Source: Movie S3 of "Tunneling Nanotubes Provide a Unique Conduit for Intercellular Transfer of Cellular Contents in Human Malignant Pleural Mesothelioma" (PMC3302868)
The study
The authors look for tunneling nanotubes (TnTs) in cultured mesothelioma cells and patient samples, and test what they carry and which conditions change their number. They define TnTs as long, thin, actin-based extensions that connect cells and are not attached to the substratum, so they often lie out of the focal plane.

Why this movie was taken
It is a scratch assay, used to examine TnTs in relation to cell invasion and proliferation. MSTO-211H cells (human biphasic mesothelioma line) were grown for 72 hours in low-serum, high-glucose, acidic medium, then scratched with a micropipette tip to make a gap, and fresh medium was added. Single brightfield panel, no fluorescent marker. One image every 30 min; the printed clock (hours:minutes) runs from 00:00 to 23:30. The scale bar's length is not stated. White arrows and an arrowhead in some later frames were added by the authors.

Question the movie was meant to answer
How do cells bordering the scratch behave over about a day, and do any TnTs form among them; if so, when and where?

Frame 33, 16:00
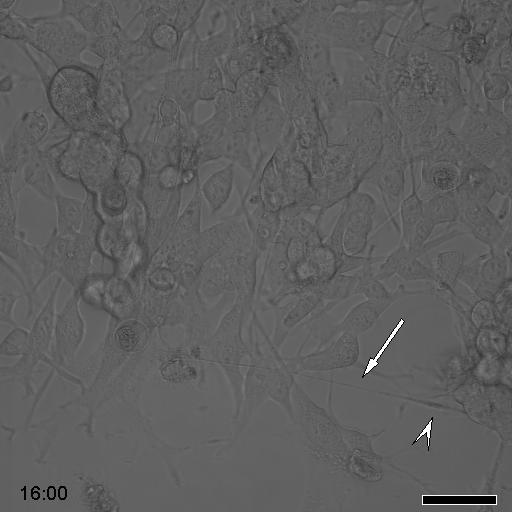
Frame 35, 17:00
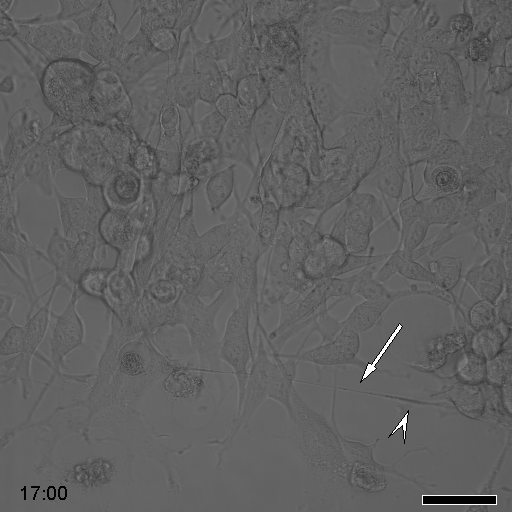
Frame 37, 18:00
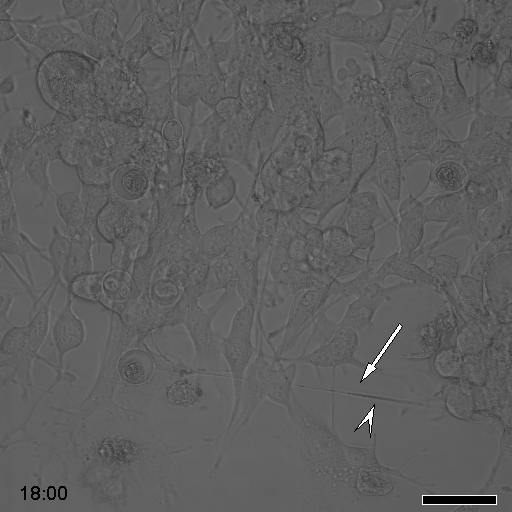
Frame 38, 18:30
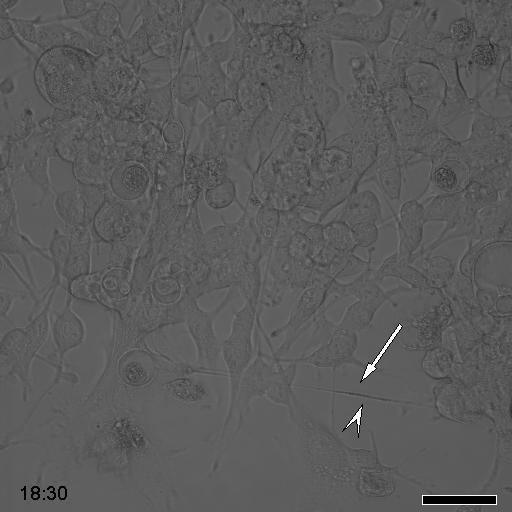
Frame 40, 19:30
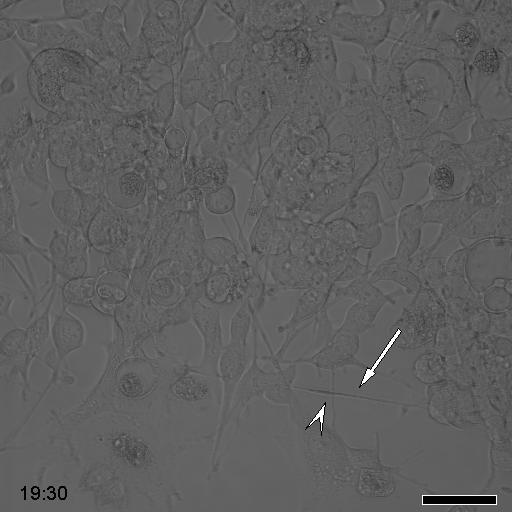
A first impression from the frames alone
A spindle-shaped swelling travels one way for about four hours along a taut cell-to-cell process, lengthens as it goes, then stalls as the culture fails. Seen: from 16:00 to 20:00 the swelling leaves the opposite cell, advances in successive half-hour frames, becomes a longer and thinner spindle, and stops near the border cell. In most intervals the opposite cell's margin moves less than the swelling. Established: nanotubes can carry cargo, but membrane tubes also carry tension-driven bulges, and retracting ends gather cytoplasm. Inference: lengthening while moving fits a retracting end or a sliding junction of two merged strands at least as well as a compact organelle. Earlier the frayed tip of this same process lay near where the swelling formed. Stalling as cells fail suggests that the motion needs energy or cortical tension.

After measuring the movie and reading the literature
Nanotube "cargo" may be a retracting strand
In one event in one movie, the dark swelling that the authors call cargo in a nanotube starts as the tip of an existing process and stretches as it moves, and two faint beads ahead of it seem to move with it, so it may be a strand being drawn back rather than a package sliding through a tube.

Mesothelioma cells facing a scratch send out long processes. One, from the left border, reaches a cluster on the right, and the authors mark a swelling on it as apparent cargo. The first reader suspected a retracting end or a sliding junction.

First, the limits: this is one event in unlabelled cells at 30-min sampling, and the test that would best separate the readings did not reach significance.

The movement is real. The swelling moves left about 16 px per half hour in frames 33-40 and then stops. It lengthens from 24 to 51 px because its front outruns its rear. The opposite cell's edge moves only about a third as fast, and a crossing fibre stays put, so drift, a moving anchor and focus are out.

What is it? Three things favour a retracting strand. In frames 25-31 a dark frayed tip already lies where the swelling starts. A tail is paid out behind, to nearly 90 px. Two faint beads ahead, picked by eye, move left at 18-20 px per frame, the front's speed. A blind search over all peaks also favours 18 px per frame, but random peaks do as well 17% of the time, and correlation fails in frames 37-40. The same search correctly finds the stalled strand still. Bead co-movement is therefore suggestive only.

Before the motion, the tip and a dark knob far to the left move right together at a constant spacing of 191-195 px, as if on one strand. In frames 31-33 the knob jumps about 60 px left, and the swelling follows. The spacing grows by 45 px meanwhile, so the strand stretched or slipped.

The cause is untested. A cell beside the strand's left part becomes blebbing at frame 29, but the knob moves right until frame 31, so death as trigger is weak. I found no accumulation of material at the left end. The stall comes as neighbouring cells slow down, but also as the front nears the border cell; a need for energy or tension is not shown. A sliding junction and true cargo remain possible.

The source legend reports "apparent movement of cargo" without speed, shape or origin; the figures I viewed do not show the scratch assay. Movie S4 gave no match by eye. The nearest paper I read shows actin retracting within membrane tethers, with build-ups drifting to the base. Process retraction is ordinary; what remains is a caution that this one published cargo example may be a retraction.

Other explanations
1. Compact cargo in a stationary open tube (authors' reading), about 18%. For: directed movement; other experiments in the paper show transfer; beads could be further cargo at the same speed. Against: doubles in length, starts as an existing tip, no entry into the border cell seen.
2. Sliding junction or unzipping of two apposed strands, about 17%. For: two near-parallel lines right of the swelling in frames 33-34, tail darker than the strand ahead. Against: would not need beads ahead to move, but that movement is only tentative.
3. Tension-driven bulge or bulk cytoplasmic flow, about 9%. For: stretching with roughly kept darkness. Against: a bulge wave need not carry beads ahead; flow could.
4. Artefact, about 1%. Against: crossing fibre fixed, continuous series, stalled-strand control.

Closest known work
Nearest opened: PMC13578904 (passages). Tethers pulled from axons; actin retracts apparently as intact filaments, with local build-ups drifting to the base. Same: material retracting along a thin strand toward its base. Differs: minutes, about 10 µm, artificial tether, labelled actin. Left as new: one hours-long example between cancer cells, previously captioned as cargo.
PMC5485076 (passages opened): TNTs from apoptotic to viable PC12 cells; membrane passes outward, no reeling-in in the passages found.
PMC4572865, PMC5833423, PMC9950420 (abstracts only): mitochondria through TNTs from healthy to apoptotic cells; mitochondria at about 17.5 nm/s; swellings on retraction fibres.

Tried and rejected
Blind common-speed test for beads: not significant (p = 0.17). Profile correlation of the swelling locked on fixed structure in several intervals; of the segment ahead failed in frames 37-40. Thickening of the far-left strand: erratic, no trend. Death as trigger: timing does not fit well. First ridge trace followed a wrong line in frames 31-32 and the arrow; replaced in a check. Patch drift check corrupted by moving arrowhead. Movie S4 searched by eye without a match. Searches for close-ended nanotubes from sliding filopodia found no matching paper.

